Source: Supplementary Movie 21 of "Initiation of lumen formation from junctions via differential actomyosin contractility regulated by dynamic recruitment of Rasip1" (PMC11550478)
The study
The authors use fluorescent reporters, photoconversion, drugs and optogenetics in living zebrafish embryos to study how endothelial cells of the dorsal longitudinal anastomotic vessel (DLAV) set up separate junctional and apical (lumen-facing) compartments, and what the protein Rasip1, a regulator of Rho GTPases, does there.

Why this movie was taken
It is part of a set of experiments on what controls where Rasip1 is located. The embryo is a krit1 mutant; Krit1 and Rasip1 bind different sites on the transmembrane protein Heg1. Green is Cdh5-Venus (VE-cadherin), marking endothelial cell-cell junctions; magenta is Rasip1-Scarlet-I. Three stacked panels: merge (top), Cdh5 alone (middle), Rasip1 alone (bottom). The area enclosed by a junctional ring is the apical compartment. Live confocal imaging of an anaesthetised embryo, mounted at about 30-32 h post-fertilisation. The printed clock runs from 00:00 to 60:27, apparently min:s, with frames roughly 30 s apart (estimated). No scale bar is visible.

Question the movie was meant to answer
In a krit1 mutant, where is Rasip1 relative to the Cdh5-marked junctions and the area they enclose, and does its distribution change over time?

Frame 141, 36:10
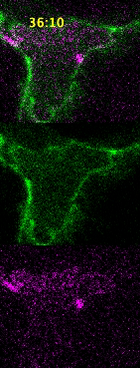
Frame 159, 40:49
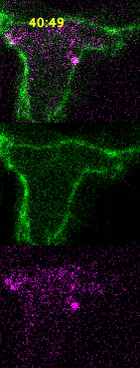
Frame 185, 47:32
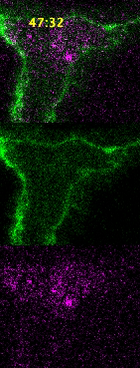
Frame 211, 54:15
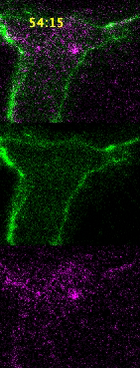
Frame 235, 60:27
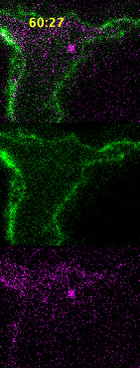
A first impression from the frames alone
A Rasip1 line forms late along one flank only. Seen: a faint Rasip1 line along the left flank emerges after about 37:00 and is clear at 49:36-54:15 and 60:27. Cdh5 does not visibly rise to match it, the right flank lacks it, and the apical haze is fading at the same time. Known: Rasip1 has been reported at endothelial junctions, and Krit1 loss was reported to reduce junctional Rasip1. Inference: a Krit1-independent route can place Rasip1 beside a junction, selectively on one side, perhaps depending on which cell owns the membrane or on local tension. An edge-on apical sheet could look the same.

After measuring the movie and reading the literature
Late Rasip1 stripe along one vessel edge
In the single krit1-mutant zebrafish vessel filmed, a thin stripe of the protein Rasip1 really does build up late along mainly one edge, just inside the cell junction, but the movie cannot tell whether it is attached to the junction or is a narrow strip of lumen-facing membrane seen on edge.

The tests that would settle the meaning of this line cannot be run on the file: no z-volume, no apical membrane marker, no second krit1 embryo. What follows is 1 flank of 1 ring in 1 embryo.

Rasip1 normally coats the lumen-facing membrane enclosed by a Cdh5 ring and moves to junctions when they contract. In krit1 mutants the source paper calls the junctional share poor. The first reader saw a faint Rasip1 line appear late along one flank of the lower arm.

The line is real. With duplicate frames removed, left-flank contrast rises from 3.0±0.8 before 31 min to 16.1±1.5 after 41 min and is positive in 38 of 38 late images; paths shifted 11 px or more into the lumen show nothing. The best step is at 37 min, but a hinge fit puts the start at 26 min, and a weak excess exists in the first minutes. Rasip1 peaks 2-3 px inside Cdh5, while 3 of 4 landmark fits register within about 1 px, so bleed-through and misregistration are unlikely.

Two statements need changing. Cdh5 on that flank does rise, 22-29% at its peak, though Rasip1 rises 1.7-2.6-fold. The right flank has a weak counterpart, 3.6±0.3 against 0.4±0.8 early.

Meaning is untested. I lean (about 50%) to a narrow strip of apical membrane seen edge-on: by eye the left flank is two Cdh5 lines early and at 52-60 min, with Rasip1 between them or on the inner one in the upper part; the neck widens from about 31 to 48 px; stacks in this study were flattened by projection. Several measurements go against this: Rasip1 outpaces Cdh5, especially at 53-60 min, and after detrending the line does not follow neck width (-0.10) and opposes the Cdh5 shoulder (-0.38). Residual junction-side recruitment without Krit1 is close behind (about 38%). That would be unsurprising: Rasip1 binds HEG1 without KRIT1 and ccm1 morphants lose only part of their junctional Rasip1 (the nearest known result). Reported recruitment accompanies constriction; here the neck widens.

The line is faintly visible in Fig. 8E at 45:28 and 59:56, unmarked and undiscussed. Related lines appear by eye in 2 of 5 other movies, none stated to be mutant. Cell ownership and tension as causes of the asymmetry have no evidence here. What remains new is the live, late, mostly one-sided line in this vessel.

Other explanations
Residual Krit1-independent recruitment beside the junction, about 38%. For: continuous line parallel to the junction, rising more than Cdh5 while apical haze fades; Rasip1 binds HEG1 without KRIT1 (PMC4733052); ccm1 morphants show reduced junctional Rasip1, called partial delocalization (PMC8380458). Against: offset to the apical side; the neck widens whereas reported recruitment goes with constriction. Flank length was not measured, so local constriction is not excluded.
Drift or new membrane entering the window, about 8%: the flank moves from column 51 to 14, the frame drifts about 19 px left. Against: contrast is measured relative to the tracked flank.
Bleed-through, channel offset, bleaching or noise, under 5%: Cdh5 peak is 115 early with little Rasip1 line and 144 late with a clear one; red peaks off the green peak; shifted paths are flat; bleaching cannot make a rise.
Cell ownership or local tension as the cause of one-sidedness: untested here.

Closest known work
Nearest: PMC8380458 (opened, passages). Same: Rasip1 shifts from apical to junctional over time in ISVs, and ccm1 (krit1) loss only partly removes junctional Rasip1. Differs: fixed tissue, morphants, no flank difference.
PMC11550478 (source, opened): linear junction-proximal Rasip1 and shuttling in wild type; weaker junctional Rasip1 in krit1. Does not describe a late line in krit1.
PMC4733052 (opened, passages): Rasip1 binds HEG1 independently of KRIT1 and needs HEG1 to reach junctions; cultured cells.
PMC11564304 (opened, passages): Heg1, Rasip1 and Radil2a recruited to constricting junctions; its Video S13 (Cdh5 with Rasip1 in krit1 mutants) could not be viewed and might show the same.
Left as new: only the live, late, mostly one-sided line in 1 krit1 vessel.

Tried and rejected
Noise: rejected by inward-shifted paths. Bleed-through and channel offset: rejected. Bleaching: cannot make a rise. Frame duplication: found and removed. Rasip1 spreading down from the upper-left junction: no clear downward front in the kymograph (by eye). Coupling to neck width: raw 0.73, detrended -0.10, so a shared trend only; coupling to Cdh5 shoulder: detrended -0.38, against the edge-on reading. One landmark registration failed and was discarded. Not done: linescans in wild-type movies (Movie 15 only averaged), flank-length measurement.

